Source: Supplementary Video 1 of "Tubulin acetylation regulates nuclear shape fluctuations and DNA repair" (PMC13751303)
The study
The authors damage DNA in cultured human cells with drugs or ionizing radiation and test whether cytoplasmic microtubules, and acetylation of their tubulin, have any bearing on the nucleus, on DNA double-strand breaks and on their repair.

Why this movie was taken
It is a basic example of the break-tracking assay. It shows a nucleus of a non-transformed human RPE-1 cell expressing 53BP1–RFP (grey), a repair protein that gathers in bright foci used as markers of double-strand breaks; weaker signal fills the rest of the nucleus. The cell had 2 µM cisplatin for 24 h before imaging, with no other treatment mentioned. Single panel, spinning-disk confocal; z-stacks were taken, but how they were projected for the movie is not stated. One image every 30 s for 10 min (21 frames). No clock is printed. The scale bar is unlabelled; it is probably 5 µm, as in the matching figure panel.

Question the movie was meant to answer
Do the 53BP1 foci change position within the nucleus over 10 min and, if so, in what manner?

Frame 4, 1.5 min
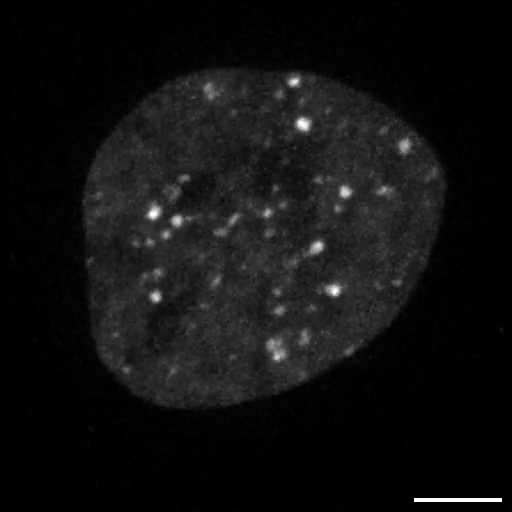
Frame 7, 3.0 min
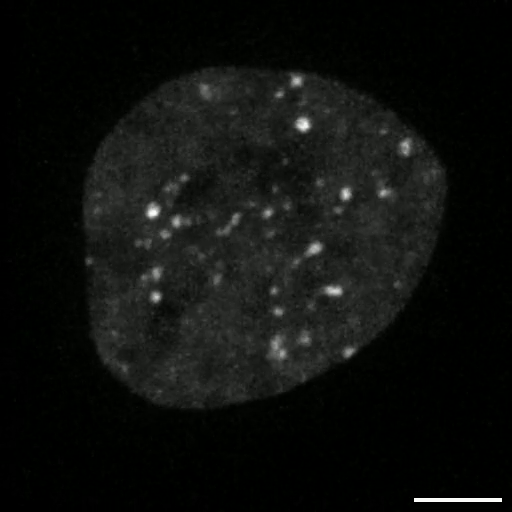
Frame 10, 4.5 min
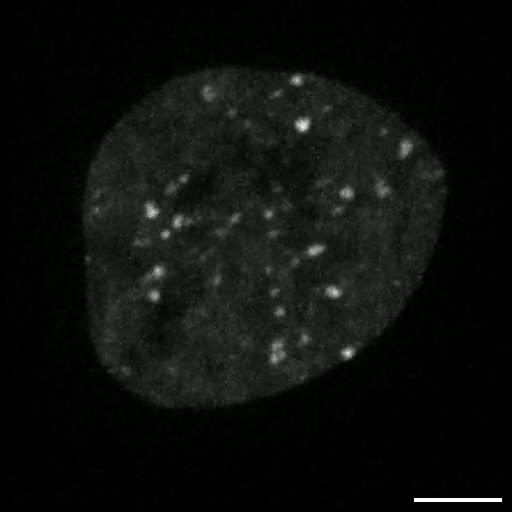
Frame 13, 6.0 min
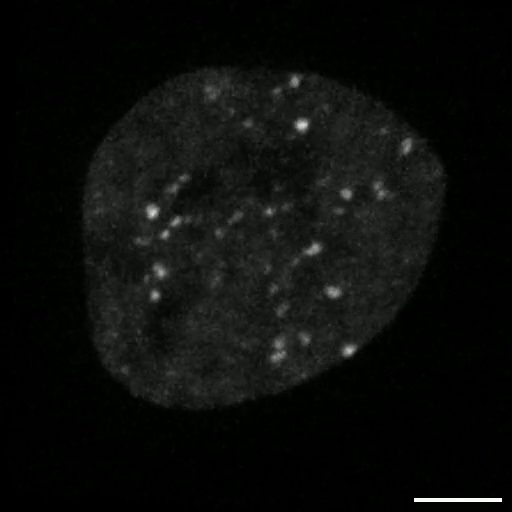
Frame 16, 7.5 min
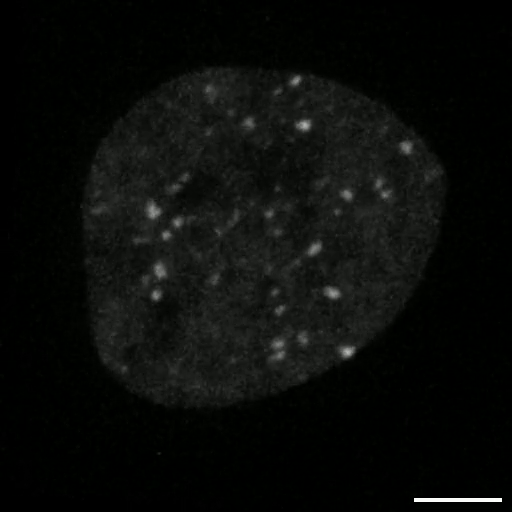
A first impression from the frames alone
A domain at the nuclear envelope gains 53BP1 for the whole movie while the nucleus dims. Seen: the rim focus is barely detectable at first, clear by 2-3 min, and among the brightest foci by 10 min. Meanwhile the nucleoplasm loses about half its signal and compact foci dim broadly in step. The rise is sustained and stays at one place on an almost still envelope. From other work: 53BP1 is recruited over minutes, and breaks near the envelope can meet lamina, pores or LINC-linked cytoskeleton. Inference: this could be a new break, delayed 53BP1 loading on older damage, or a break being drawn to and held at the envelope where microtubules could act on it. It could also be a domain rolling up the curved nuclear side into the imaged depth.

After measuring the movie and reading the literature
A repair focus assembles at the nuclear edge
In one cisplatin-treated human cell, a spot of the DNA-repair protein 53BP1 builds up at the nuclear edge over about 5 minutes while the rest of the nucleus bleaches, but three spots away from the edge build up in the same cell too, so the edge has not been shown to matter.

What cannot be tested comes first: without z-stacks, a damage marker or an envelope marker, neither the cause of this focus nor its contact with the envelope can be shown.

The first reader saw something real. At the lower right edge of one nucleus, a 53BP1 spot barely above the nucleoplasm in frame 1 becomes the strongest focus measured by 10 min. Depending on the aperture its raw signal rises 6.6- to 13.8-fold, or 12.6- to 26.4-fold after correction for bleaching. The raw rise is over by about 5 min; only the corrected value continues upward. Meanwhile the nuclear median falls from 43 to 20. Bleaching or display scaling cannot make a raw rise.

The spot stays put (centre SD about 0.04 µm) on a still outline, and no neighbour loses a matching amount of signal. It was therefore not seen to be drawn to the edge or to merge. Movement in depth is the main rival. In raw-image fits the spot is narrowest when dimmest, which is not what a focus coming into sharpness should do, but a fit on smoothed images disagreed in the weak early frames. I put this rival at about 15%.

The decisive point is that the edge is not special in these data. In the same nucleus three non-rim foci grow in place. Of 18 scorable other nuclei in five movies, two show four more, all away from the rim: one in a vimentin-depleted cell and three in a control. Thus one of eight growing foci is at the rim, where a 0.6 µm band holds 11.6% of the projected area. This zero elsewhere is soft: the screen finds 81% of simulated rim spots as bright as the real one, and 47% of weak ones. No comparison between treatments is justified.

The timing is compatible with ordinary 53BP1 loading. Onset is 0.5-0.9 min; the time constant is 3.6-7.3 min corrected, but 1.9-2.3 min uncorrected. Published loading after ion irradiation has a time constant of 3.8-6.3 min. Breaks tethered at the lamina load with a delay of hours.

The source paper uses this video for localized movement; passages read contain no report of growing foci. Fig. 1h could not be viewed.

Inference: everyday assembly of a 53BP1 focus, at a new break or a late-loading lesion. Breakage by the imaging light is not excluded. Nothing here supports a role for the envelope or microtubules.

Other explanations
1. Movement in depth into the imaged stack (about 15%). FOR: curved edge, projection unstated, no z data. AGAINST: in the raw-image fit the spot is narrowest when dimmest and does not sharpen, though the smoothed fit disagreed; edge still; centre still; compact foci steady after correction. Growth of width with brightness does not by itself exclude entry at the edge of a stack. 
2. Break drawn to and held at the envelope (under 5%). FOR: it ends at the edge. AGAINST: grows in place from first detection, no track, no donor: largest nearby loss 1.18 versus gain 5.70. An approach along z is not testable. 
3. Bleaching or display scaling (under 2%). AGAINST: raw signal rises 6.6- to 13.8-fold. It does account for the dimming of everything else. 
4. Imaging light makes the break: a sub-case of the best explanation, untestable without an unilluminated control. FOR: gains occur during imaging. AGAINST: 159,268 is already rising at frame 1 and 16 of 18 scorable other nuclei show no counted case. 
5. Slow loading typical of the lamina. AGAINST: rim focus reaches half-maximum by 3.5 min, within the 2.0-8.0 min range of the non-rim ones; published lamina delay is hours, but time of breakage here is unknown.

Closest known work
Nearest: PMC3408406 (opened). Live 53BP1-GFP loading after ion irradiation, lag 77-160 s, tau 230-380 s. Same: gradual saturating gain over minutes. Differs: synchronous radiation damage, HeLa; here unsynchronised, after cisplatin, one focus at the edge. What is left as new: only the cisplatin/rim setting of one focus, which is not a new kind of behaviour. 
PMC4233239 (opened): I-SceI breaks tethered at the lamina recruit 53BP1 later (maximum 24 h vs 20 h) and do not migrate. 
PMC7555951 (opened): individual 53BP1-GFP foci appear, disappear and change intensity; 2.3 per untreated nucleus. 
PMC5855741 (opened): foci at 1-min intervals for 75 min after radiation. 
PMC4479605 (opened): spontaneous and radiation foci tracked live. 
PMC6251881 (opened): nothing relevant found in the passage. 
PMC3509127 (abstract only): 53BP1 gain at laser breaks is Gompertz-like. 
Source: PMC13751303.

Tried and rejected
Against my reading: smoothed isotropic fit gave a broader early rim spot; fold and tau change with aperture and with bleach correction; the appearance screen misses about a fifth of bright and half of weak simulated rim spots, and in Video 11 siαTAT1 found 0 of 12 weak ones. The width argument is therefore weaker than I first stated, and absence elsewhere is not proven. 
Corrected: other nuclei screened number 19, not 20; the fold is a range, not 31. 
Rejected: first tracking used a wrong position and followed background. Screen hits at Video 3 IR8h and Video 4 αTAT1-OE 306,360 are moving foci. Video 11 siCtrl 52,43 is a faint wandering blob near the label; 73,175, 164,301 and 131,269 were not checked by eye and not counted. Video 11 siPlec+siαTAT1 failed normalisation. Weak hits in siαTAT1 (Videos 10, 11) and V4 253,402 and 335,361 not counted. Video 11 siCtrl has a very dim background (median 10 to 6), so its ratios are not comparable with other panels. Onset and tau of foci that had not saturated are unconstrained.

